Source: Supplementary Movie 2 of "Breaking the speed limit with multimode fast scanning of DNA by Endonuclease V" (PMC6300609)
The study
The authors film single DNA repair proteins on a 12-kbp piece of λ-DNA, anchored to glass at one end and held stretched by an optically trapped bead at the other, to learn how the proteins scan DNA. No cells are present.

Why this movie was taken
It shows example trajectories of purified Thermotoga maritima EndoV with an intact wedge motif (called wild-type, but carrying D43A so it cannot cut DNA). Each protein carries one dye, ATTO 647N, shown as a white spot; the DNA is not stained. Three stacked panels are labelled Hopping, Sliding and Interrogating, the authors' names for classes assigned from the diffusion analysis. Each has a green box and, around the spot, a magenta circle, probably the region of interest and the tracking mark (not explained). "Fr" counters probably count frames within each trajectory; white panels are probably gaps between trajectories. EndoV exposure was 7.5 ms per frame. The printed clock runs from 0.0 to 2.7 s; a 1 micron scale label is printed.

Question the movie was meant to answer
How does the labelled protein's position change from frame to frame in each panel, and do the panels differ?

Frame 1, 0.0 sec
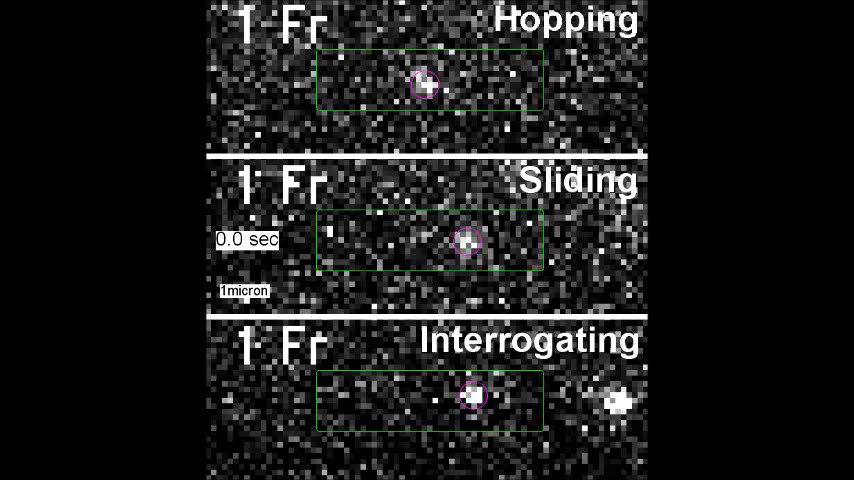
Each panel holds one EndoV molecule, probably just bound to a stretched λ-DNA molecule that is itself invisible. EndoV is a repair nuclease: from other work, it recognises inosine, the product of adenine deamination, and nicks the strand nearby. Its wedge motif pushes into the double helix at the lesion and separates the strands, while the damaged base flips into a pocket (PMC4650699). Here D43A removes a catalytic metal-binding residue, so the protein can search but cannot cut.

A repair protein must find rare lesions among thousands of normal base pairs, using thermal motion alone. It may hop, briefly losing close contact and rebinding nearby; slide while staying in contact, probably following the helix; or pause to test bases, perhaps with the wedge partly inserted. These should give progressively smaller displacements along the DNA, which the movie can test.

At clock 0.0 all three trajectories are on frame 1, with a single ATTO 647N spot inside each circle. The interrogating molecule looks more compact and brighter than the other two, as expected if it moves little within 7.5 ms, although photon noise or focus could do the same. The bright spot outside that panel's box lies beyond the end of the searched stretch, where the trapped bead probably sits, so it may be the bead or EndoV on it. One frame cannot show mobility, so the labels remain the authors' classification.

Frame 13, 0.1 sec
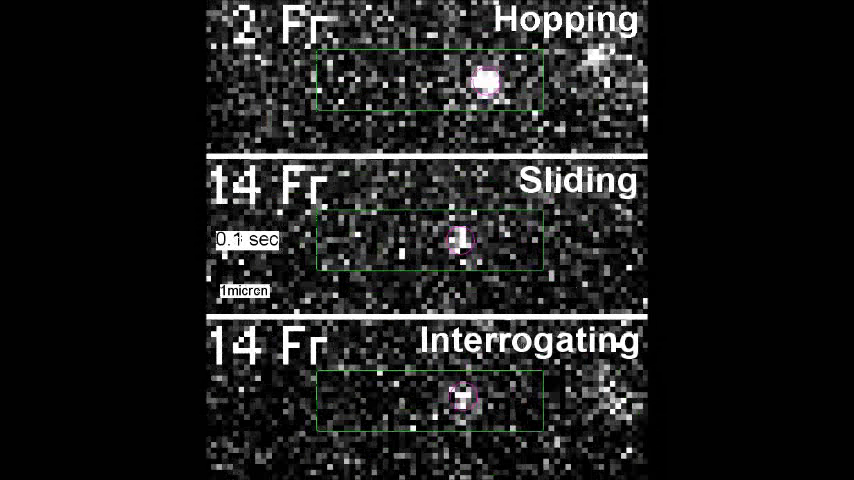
In about 0.1 s the three EndoV molecules begin to separate by mobility, as expected for different degrees of contact with DNA. The first hopping molecule reverses direction early, then travels about one and a half circle widths along the DNA before that trajectory ends after roughly ten frames; unbinding, bleaching or a cut-off segment could end it. The spot now on frame 2 is a new trajectory, so its displaced position is not a hop. The sliding molecule drifts one way and back over about half a width, consistent with thermal, undirected motion; it is faint and unmarked at times, probably tracking gaps rather than unbinding. The interrogating molecule shifts by up to 0.4 width at the start, then stays almost in place, as if tighter contact slows it, though wedge insertion cannot be seen.

My brightness suggestion is weakened: the new hopping spot is now the brightest. The signal outside the interrogating box swells within a few frames, then spreads and fades, which suits several proteins meeting the bead, or light from the bead itself, better than one firmly stuck EndoV.

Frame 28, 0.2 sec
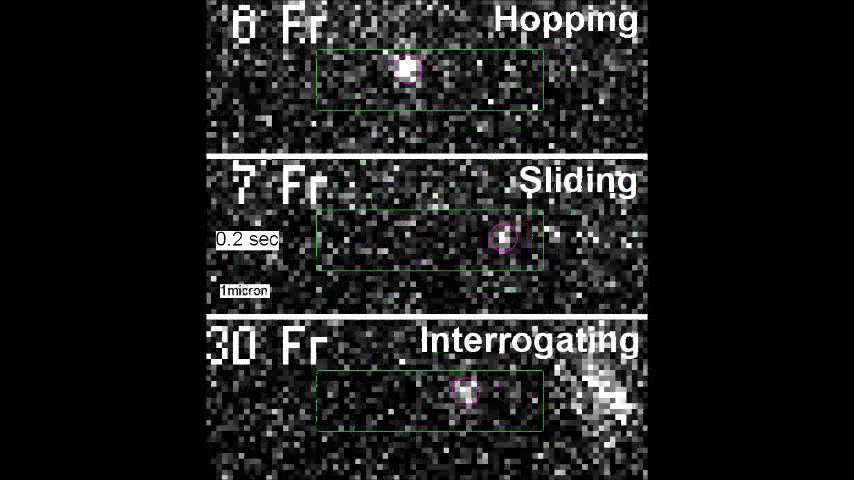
The interrogating EndoV keeps holding one site while the other two panels each finish a trajectory and start another, so the clearest contrast is now in how long a molecule stays put. From its frame 14 to 30, roughly 0.12 s at 7.5 ms each, it only jitters within about a quarter of a circle width and stays bound through a brief faint, unmarked frame. Tight contact probably restrains it, though a site it favours could do the same.

The earlier hopping molecule moves over a circle width in about five frames, while a second marked spot, perhaps another EndoV binding briefly, appears and vanishes. The first sliding molecule drifts about 0.7 width. Among their replacements, though, the new slider steps about half a width one way and then drifts about 0.75 back, while the new hopper shifts only about 0.3. With so few random steps, one stretch cannot identify a mode.

The signal outside the interrogating box brightens into a broad band, too large for one protein; several EndoV on or near the bead is the likeliest guess, since it lies beyond the end of the searched DNA.

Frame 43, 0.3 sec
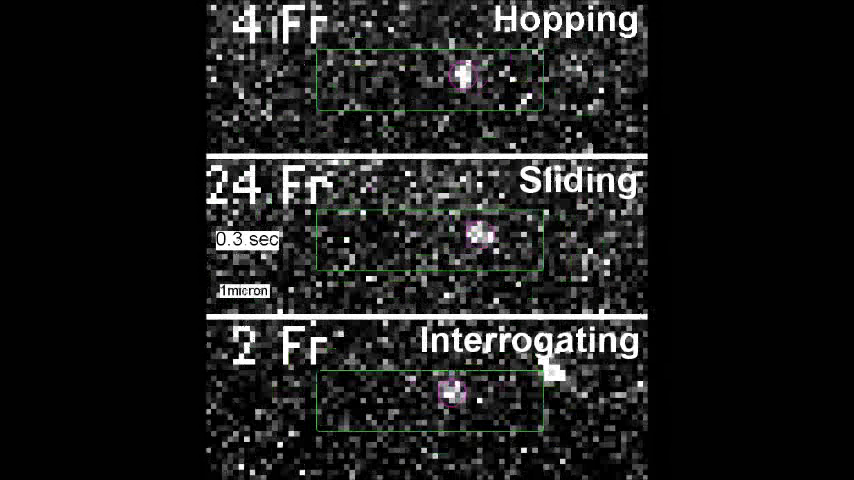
The hopping EndoV now covers the most DNA, as expected if it spends moments out of close contact, where little holds it to one site. From its frame 6 to 13, about 50 ms, it travels about 1.9 circle widths along the DNA with one small step back, then returns about 0.4 width before the trajectory ends. A run this short can still be random motion.

The slider drifts about one circle width by its frame 15 and holds within about 0.2 width to frame 18, then jumps back about 0.75 width in a single 7.5 ms exposure before drifting on. That step is as large as a hopper's. A brief loss of contact could allow it, but so could a chance fast slide, so large steps are not confined to one class.

The interrogating molecule jitters mostly within about a quarter width, apart from a brief excursion of about a third of a width near frame 35, and lasts 42 frames, roughly 0.3 s, before a new trajectory replaces it.

The next hopper first appears as a faint, unmarked streak, perhaps EndoV moving within one exposure, then as a compact spot. The broad signal disappears with its trajectory, so it belonged to that recording.

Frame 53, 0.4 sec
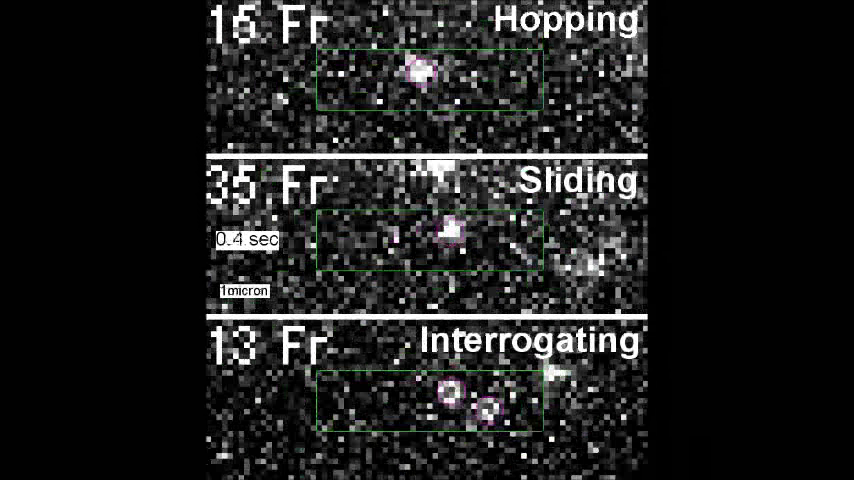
Over these 11 frames, about 80 ms, thermal motion carries the hopping EndoV about one and a half circle widths along the DNA, while the slider covers just over one width in the same direction. The hopper's progress is uneven: small steps, then over half a width within two frames. Brief loss of close contact could allow such a jump, but so could fast sliding. The slider simply goes on drifting after its earlier backward jump, so whatever allowed that jump was brief. The first two classes therefore overlap here, and these tracks cannot tell how each protein moves.

The interrogating molecule differs clearly, jittering within about a quarter width. This is the second consecutive trajectory held near one spot, probably by tight contact. A second spot is marked near the box edge, then over a width closer and visibly off the first molecule's line. It is perhaps EndoV in solution or two separate molecules, rather than one protein moving along the DNA.

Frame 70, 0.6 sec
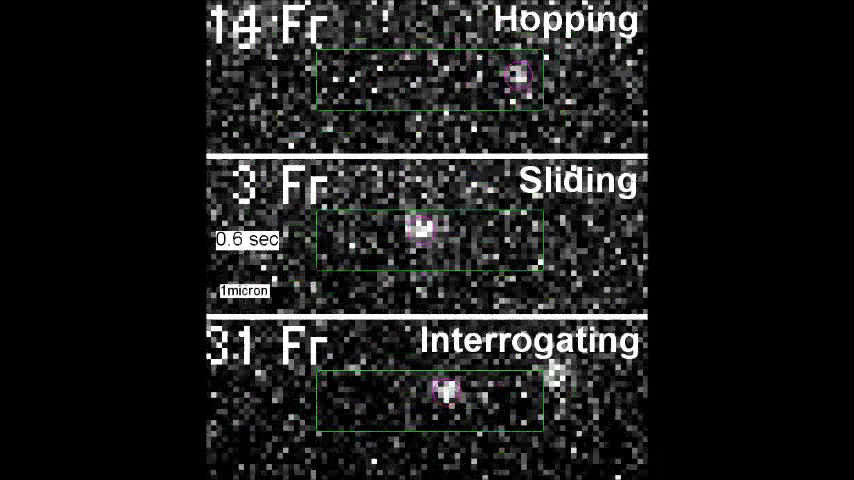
The interrogating EndoV stays held while the hopper and slider keep exploring the DNA. From frame 13 to 31, about 0.14 s, the interrogating molecule jitters within about a quarter of a circle width, consistent with tight contact.

A new hopper covers about two widths within 14 frames, nearly all one way but in bursts: almost one width early, a near-stop from frame 5 to 9, then another advance. Loosened contact alternating with closer binding could explain this, though so could random steps. The slider moves about one width the other way, more gradually, before its trajectory ends near frame 47; its replacement shifts almost half a width in one frame.

Beside the slider, a second marked spot moves off the DNA line, so it is probably not sliding. A free protein this small should blur, so brief glass contacts or an aggregate are guesses.

A flickering signal like the earlier one lies outside the interrogating box, so it was not unique to the first trajectory.

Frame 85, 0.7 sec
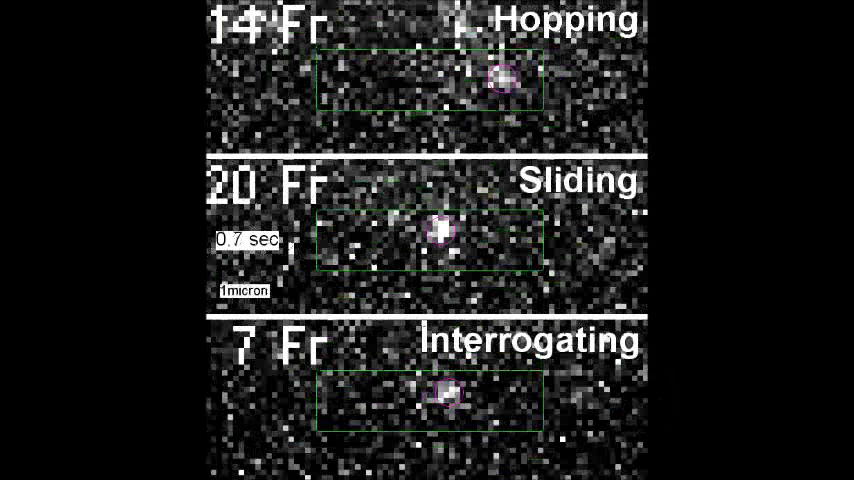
The three EndoV molecules now separate in the expected order. A new hopper stays within about a third of a circle width through frame 5, then covers over one width in the next four frames and more than half a width in three more, before turning back by frame 14. A near-stop followed by a burst fits close contact loosening, but random steps could produce it, and no dissociation is resolved.

Over frames 3 to 11 the slider drifts about 0.8 width. It falls back about 0.4 between frames 13 and 15, then holds within about 0.2 width. At frame 18 it is faint and unmarked but still in place, and it brightens again by frame 20, so it probably stayed bound while its dye flickered.

The earlier interrogating molecule lies about half a width away at frame 37 but is back near its place one frame later, so this is either a very brief release or localisation error, and it remains restrained. Its replacement barely moves, though only seven frames have passed.

Beside the hopper, a second marked signal lies well off the DNA line, then spreads and fades, perhaps protein drifting out of focus.

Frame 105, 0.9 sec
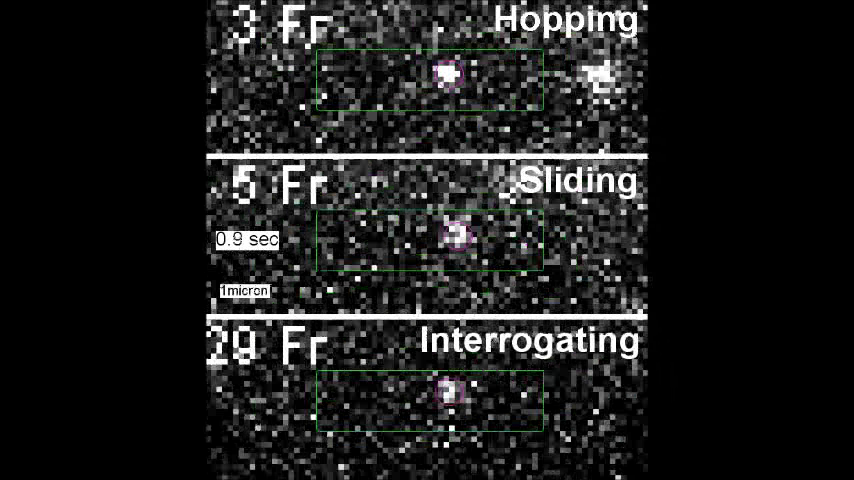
The hopping EndoV reverses and nearly returns to where it was, as expected of a search driven by thermal motion with no built-in direction. A new hopper jumps about 0.8 circle width within one exposure, between frames 6 and 7, wavers there through frame 10, then moves back about 0.7 width by frame 12, about 15 ms. Loosened contact could allow both moves, but so could fast sliding. The next hopper has only reached frame 3.

The slider also doubles back, more gradually: about 0.8 width out by frame 29, then about 0.4 back by frame 33, one frame before its trajectory ends. Its replacement shifts about 0.4 width between frames 3 and 5, so it too stays mobile.

The interrogating molecule jitters mostly within about a quarter width from frame 7 to 29, roughly 0.17 s, strengthening the case for tight contact, or for a preferred site. A second marked spot lies over a width off its line at frame 18 and has nearly faded a frame later; another appears on the same side at frame 24 and is gone by frame 25. These are probably other EndoV passing or briefly touching glass, and neither dislodges the held one.

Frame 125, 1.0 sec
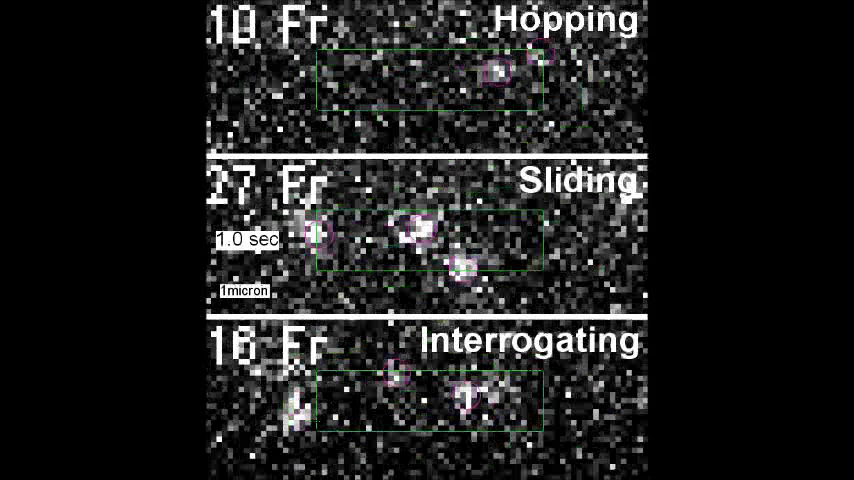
The three EndoV classes stay ordered mainly by how fast a molecule moves, not by how far it eventually gets. The earlier hopper covers about 1.4 circle widths from frame 3 to 12 before its trajectory ends. Its replacement creeps about a third of a width through frame 6, then gains roughly 0.7 width in two frames, about 15 ms, again consistent with loosened contact or a run of random steps. The slider travels a similar distance, about 1.2 widths, but needs 22 frames, wavering on the way, as expected if close contact adds friction. A new interrogating molecule stays within about a third of a width from frame 3 to 16, the fourth held near one spot.

Extra spots now appear in all three panels. With the slider still visible, its two marked companions are probably separate EndoV molecules. One lies nearly on the DNA line and may have just bound the same DNA; the other is over a width off it, probably in solution or touching glass.

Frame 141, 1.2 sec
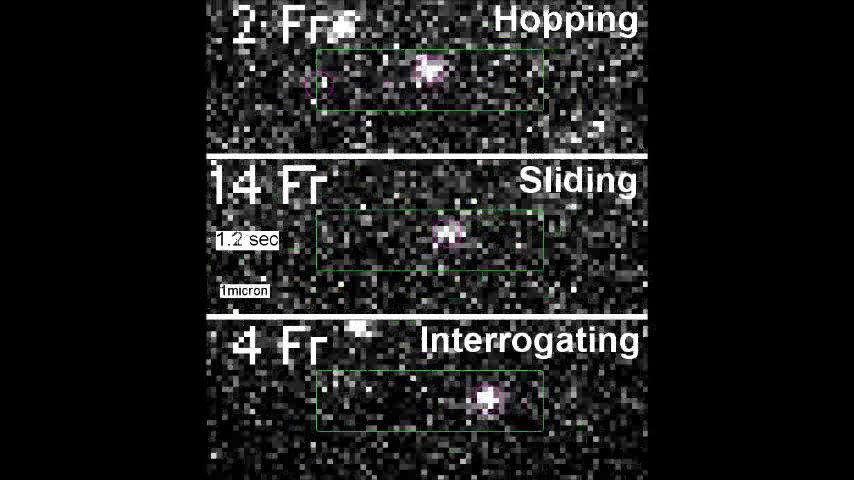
Over these 0.1 to 0.2 s, the interrogating EndoV stays held while the other two classes overlap again. The fourth interrogating molecule jitters within about a quarter circle width from frame 16 to 27. It fades around frame 24 and brightens one frame later without moving, so its light output probably changed rather than its grip on DNA. Its replacement barely shifts by frame 4.

A new hopper moves about 1.2 widths between frames 4 and 8, half of that in one frame, then turns back. The new slider holds still through frame 5, steps over half a width in one frame, reaches about 0.8 width by frame 9, returns over half a width in two frames, then nearly stops. Loosened and renewed contact could produce either path, but so could random steps; this slider's quick return weakens my idea that speed separates the classes.

The large signal that lay across from the fourth interrogating molecule is soon gone, as a drifting protein clump would be. A broad disc beside its replacement, at the bead end of the DNA, also shows only in the first frame; EndoV brushing the bead is one guess.

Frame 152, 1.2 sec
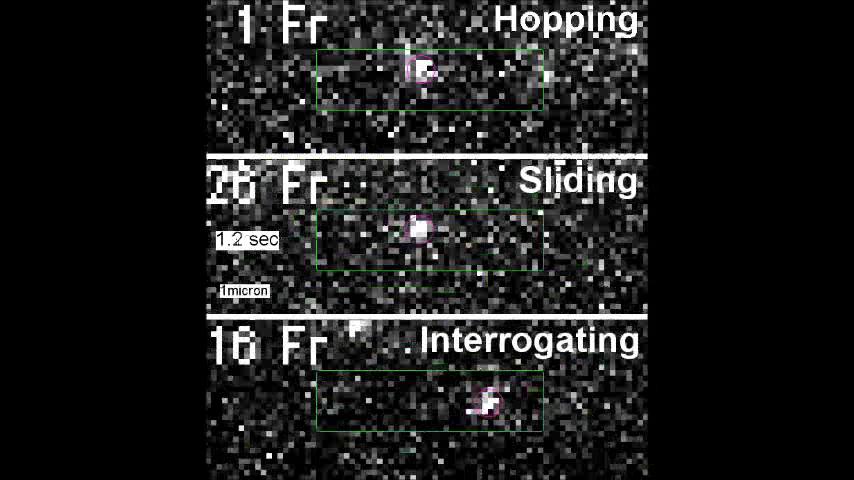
The slider now out-travels the hopper, as can happen when both are driven by thermal motion and followed for only a few random steps. This hopping EndoV moves a little over half a circle width one way by frame 6, then returns by frame 9, ending near where it was at frame 2; its successor has only reached frame 1. The slider instead covers about 1.2 widths between frames 14 and 24, so the near-stop I noted was only temporary. About 0.6 width of that comes between frames 20 and 21, in about 7.5 ms, right after a step the other way, and at frame 26 it lies about 0.4 width back. A brief loss of close contact could give such steps, but so could fast sliding.

The interrogating molecule stays within about 0.2 width from frame 4 to 16, roughly 90 ms, again pointing to tight contact or a favoured site. A bright signal outside its box also holds position throughout, so at least this one is probably stuck protein, not a drifting clump.

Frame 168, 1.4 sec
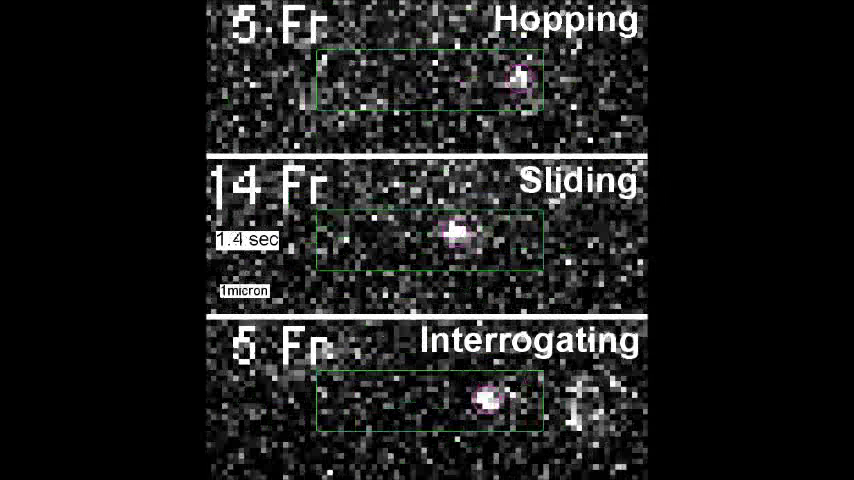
The slider now wanders out and back, then slows, so one EndoV molecule may shift between looser and closer contact with DNA. A new slider moves half a circle width one way by frame 5, turns back about 0.9 width by frame 9, over half of it in one frame, then wavers within about 0.3 width through frame 14, roughly 40 ms. That is slower than before but looser than most interrogating molecules; it may be meeting more friction there, but chance reversals could look similar.

The hopper instead travels about 1.7 widths one way from frame 1 to 9. Its successor gains nearly one width from frame 2 to 5, about half of it in each of the last two frames. A companion spot drifts off the DNA line, spreads and vanishes, as unbound protein might.

The earlier interrogating molecule dims at frame 20 yet remains in place through frame 24, so its dye probably flickered while it stayed bound. Its replacement barely shifts through frame 5. The outside signal I called stuck is gone by frame 20; bleaching, release or drift remains possible.

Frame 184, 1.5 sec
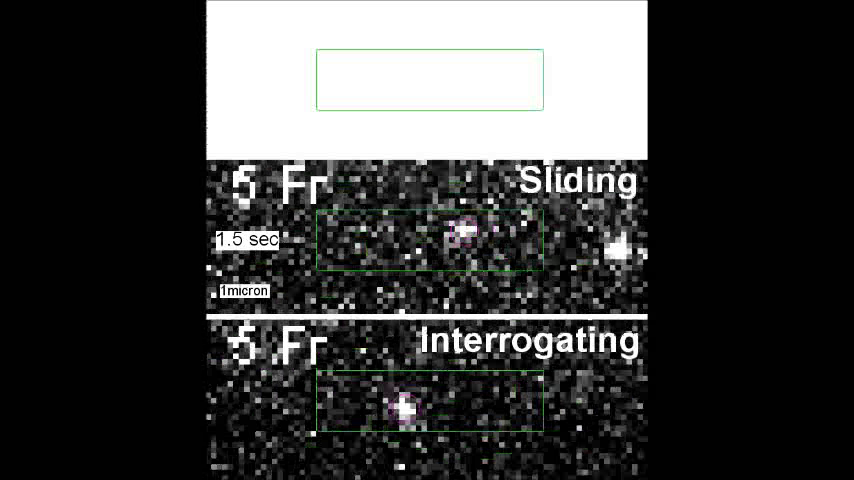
The hopping EndoV ranges furthest again, while a slider and an interrogating molecule end up covering similar distances. The hopper, which had been advancing, moves back about 1.5 circle widths from frame 5 to 10, over one width of it within two frames. Such a reversal suits undirected thermal motion. Its successor covers about 1.4 widths by frame 9, in that same backward direction.

The slider stays within about 0.6 width from frame 14 to 24, roughly 75 ms, creeping slowly on from its pause; close contact could restrain it, but chance reversals remain possible. Its successor drifts about a third of a width by frame 5. Other marked spots appear beside the first slider, by frame 24 over a width off its line, so probably separate EndoV molecules rather than ones sliding on this DNA.

The interrogating molecule holds still from frame 5 to 14, then lies almost half a width away at frame 15, the last frame of its trajectory. Its grip may have loosened, but a shift seen in one frame cannot show that restraint ended, and localisation error may contribute. Its replacement stays within about a tenth of a width through frame 5.

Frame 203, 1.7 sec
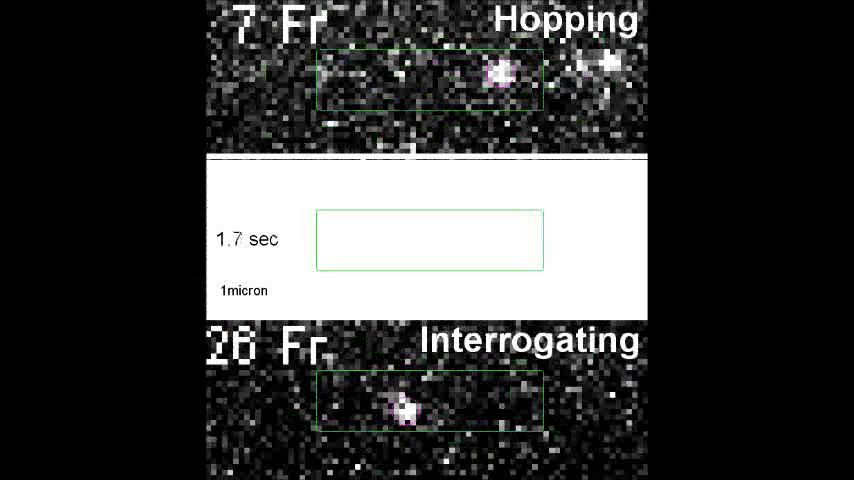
The interrogating EndoV is held the tightest here, staying within about 0.2 circle width from frame 5 to 26, roughly 0.16 s. Prolonged close contact or a favoured site could restrain it this way.

The slider moves in steps rather than steadily. It shifts over half a width by frame 13, nearly stops through frame 19, then moves about 0.4 width further the same way by frame 22, before its trajectory ends after about frame 23. A bright spot outside its box, at the bead end of the DNA, does not move meanwhile, so neither drift of the whole field nor a moving bead readily explains the slider's displacement, though local motion of the DNA is not excluded.

One hopper covers about 1.3 widths in its first six frames, then stays within about a tenth of a width from frame 6 to 9, a stretch as still as interrogation. Its successor holds until frame 4, then gains about 1.2 widths by frame 7, roughly 22 ms. Loosened contact could permit these bursts, but random steps or fast sliding could too. Duration of restraint therefore still separates the classes better than any short stretch.

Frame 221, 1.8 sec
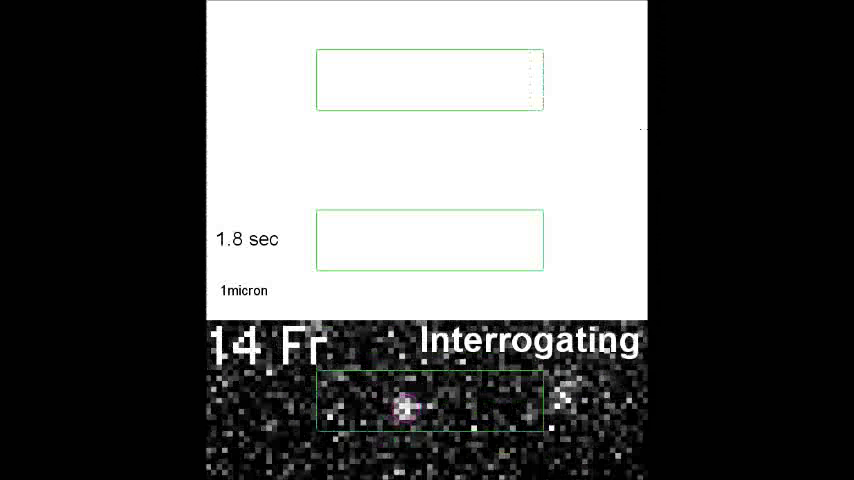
The three EndoV molecules separate in the expected order, as they should if tighter DNA contact adds friction. From frame 2 to about 13, roughly 80 ms, the hopper ends up about 1.8 circle widths along the DNA. It gets there unevenly, falling back about 0.9 width in a single exposure between frames 6 and 7 before advancing again, which suits undirected thermal motion. Bright light outside its box, at the bead end of the DNA and perhaps from several proteins on the bead, flickers but does not follow it, so drift of the field is not the cause.

The slider wanders within about 0.6 width from frame 7 to 18. A spreading signal then appears beside it, off the DNA line, probably drifting protein. The trajectory ends soon after, perhaps because the overlap spoils tracking rather than because EndoV unbinds.

The new interrogating molecule stays within about a tenth of a width through frame 14, roughly 0.1 s. It starts almost where its predecessor ended, so the two tracks may be one molecule split in two, a favoured site, or simply aligned recordings.

